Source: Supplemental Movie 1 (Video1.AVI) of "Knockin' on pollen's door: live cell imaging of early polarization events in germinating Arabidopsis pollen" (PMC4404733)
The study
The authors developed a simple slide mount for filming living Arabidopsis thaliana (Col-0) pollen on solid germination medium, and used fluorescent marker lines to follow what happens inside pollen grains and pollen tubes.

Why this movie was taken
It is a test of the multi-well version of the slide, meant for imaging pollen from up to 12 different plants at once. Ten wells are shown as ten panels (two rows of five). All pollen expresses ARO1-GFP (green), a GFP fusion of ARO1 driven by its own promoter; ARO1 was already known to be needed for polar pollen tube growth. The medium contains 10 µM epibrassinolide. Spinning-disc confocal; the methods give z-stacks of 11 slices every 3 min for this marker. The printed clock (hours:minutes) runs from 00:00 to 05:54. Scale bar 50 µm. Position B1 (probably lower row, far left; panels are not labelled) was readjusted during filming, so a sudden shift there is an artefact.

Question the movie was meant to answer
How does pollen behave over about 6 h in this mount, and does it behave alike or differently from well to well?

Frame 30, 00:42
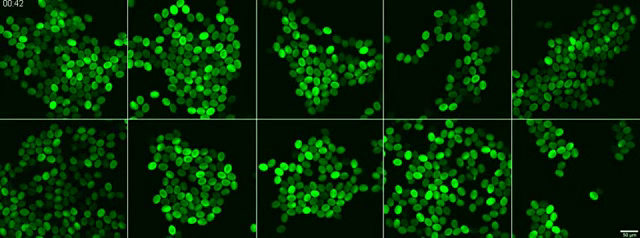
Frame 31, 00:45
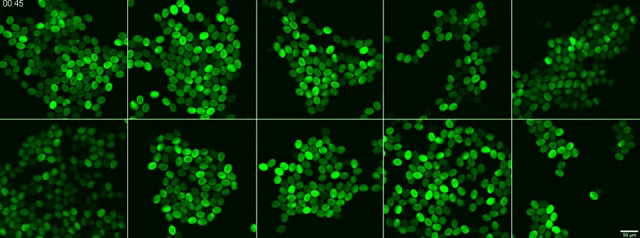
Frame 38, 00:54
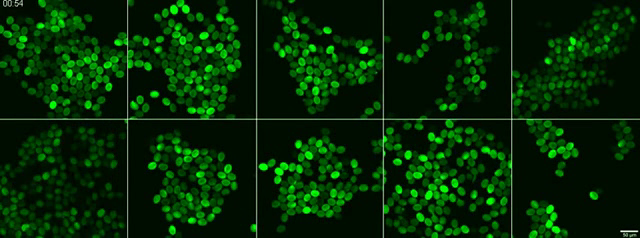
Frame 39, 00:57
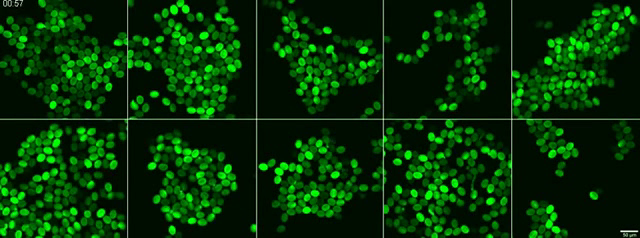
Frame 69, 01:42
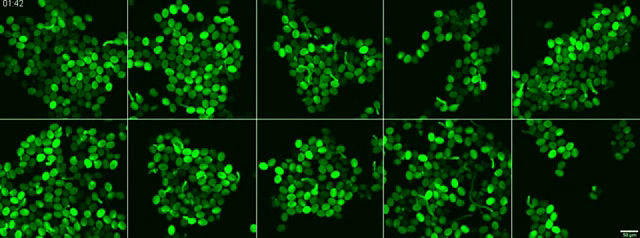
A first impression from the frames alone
Abrupt, grain-by-grain loss of ARO1-GFP clusters around the onset of germination. Frames: individual grains lose most of their signal within one 3-min step while touching neighbours stay intact. Several leave a dim body with a compact bright clump beside it that stays put. By my estimate about one grain in ten is lost between 00:57 and 01:45, as tubes first become common. Knowledge: turgor and wall strength must stay balanced during germination. Inference: the same wall-softening or exit-site programme that permits germination may cause bursting, so bursting could be failed germination rather than random death. The isolated grain also fails, so neighbour contact is not required.

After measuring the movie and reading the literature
Some pollen grains burst around germination time
In this six-hour film roughly a fifth of the 678 Arabidopsis pollen grains measured suddenly lose their fluorescent contents within three hours, usually with no tube visible beforehand, and this becomes frequent as the first pollen tubes appear; the source paper already shows and explains one such burst.

The observation holds; the explanation is only partly supported. Nothing in this movie can test turgor, wall softening or exit sites, and the test most relevant to the idea of failed germination found no bulge before bursting.

I followed 678 grains in ten wells after merging duplicate frames. A strict one-step detector flagged 196 grains before 3:00; run backwards in time it found no events in the first 105 minutes against 98 forwards. By eye, about 61 of the 83 candidates between 0:57 and 1:45 are clear collapses in place, or 9% of grains, close to the first reader's one in ten. About 43 of 60 sampled candidates from 1:00 to 3:00 are clear, which suggests roughly a fifth of grains by 3:00. The rest are displaced grains, tubes or ambiguous. Touching neighbours keep 99% of their signal. A static blob appears beside 110 of 186 candidates, against 18-24% in controls. The isolated grain is cleanest: core 199 to 77 and clump 11 to 174 in one step. Bursts do not spread between neighbours.

Bursting is rare for 45 minutes and most frequent at 75-135 minutes, while tubes become detectable. That overlap favours a link with germination and speaks against immediate hydration shock. Against a link, wells with earlier tubes do not clearly burst earlier. Signal around 141 burst candidates rose no more from 24 to 6 minutes beforehand than around 705 matched samples of other grains, although the measure responds strongly in two visibly germinating grains. Very small or brief bulges would be missed. Clump direction shows no clear preferred site. Rupture at or just before tube emergence remains my best reading, at about 55%; delayed osmotic failure is a serious rival and light damage is not excluded.

The source paper has the core of this. Figure 2D shows a grain that makes a bump and bursts, and the Discussion proposes turgor-driven burst when no growth site is established. Figure 1F shows about three of twelve grains going dark with a different marker, without comment. Figures 4, 5, 7 and 8 show no bursts. In Movie 5 sperm nuclei appear outside the filmed grain before it germinates, probably from a burst neighbour. What remains new is a rough frequency, a time course and the lack of a visible preceding bulge, in one experiment. That is a useful caution for scoring germination in this mount, not a new phenomenon.

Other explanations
(1) Delayed osmotic failure during hydration, independent of germination: about 30%. For: no pre-burst bulge; no per-well coupling to tube onset; MSL8/SYP72 mutants burst on rehydration. Against: almost no bursts in the first 45 min, though slow water uptake could delay them. (2) Phototoxicity from repeated imaging as main cause: about 10%; no unimaged control. (3) Burst of a grain with an established bulge or tube, as in Fig. 2D: about 5% for most events; seen in one or two of the early clear cases and one later (#351). (4) Focus loss or refocusing: under 5% for clear cases; focus/brightness drifts and all wells jump at 00:57, but neighbours stay at 0.99 and there are no up-steps in 105 min. (5) Displacement or tubes passing: accounts for many of the roughly 22 of 83 and 17 of 60 unclear candidates. (6) Gradual emptying into a tube: does not give one-step loss. (7) Contagion between touching grains: not supported; neighbour pairs within one step 4 against 3.1 expected, p=0.38; bursting-neighbour pairs 50 against 59 expected; the isolated grain also burst.

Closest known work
PMC4404733 (source, opened) is nearest: same event, same turgor/failed-growth-site idea, for one grain with a bump. Left as new: a rough frequency (about 21% of 678 by 3:00), a time course, and the lack of a detectable bulge beforehand. PMC8748641 (SYP72-MSL8, opened, passages): mutant Arabidopsis pollen bursts in hypoosmotic rehydration, scored by PI staining; same integrity failure, different stage and genotype. PMC5225640 (SEC3A marks the germination site; abstract only, not opened): wall materials at that site are needed to germinate; no burst timing seen in the abstract. PMC4309442 (TOD1 turgor regulator; abstract only, not opened): concerns tube turgor and growth.

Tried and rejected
First detector: 206 events from 436 grains, polluted by drift and tubes. Looser detector: 349. Both replaced by the strict one with time reversal, of which about a quarter are still unclear by eye. Ridge-filter tube length failed: it counted gaps between packed grains and was high at time 0; replaced by elongated new signal in initially dark pixels, which undercounts tubes over grains. Clump angle to grain axis: 26/38/46 events at 0-30/30-60/60-90 degrees, no clear site. Neighbour contagion: none. Per-well tube onset against burst time: not significant, onset poorly defined. Aligned pre-burst average: no bulge but biased by choosing dark sides; the unbiased ring test with positive controls also found none.

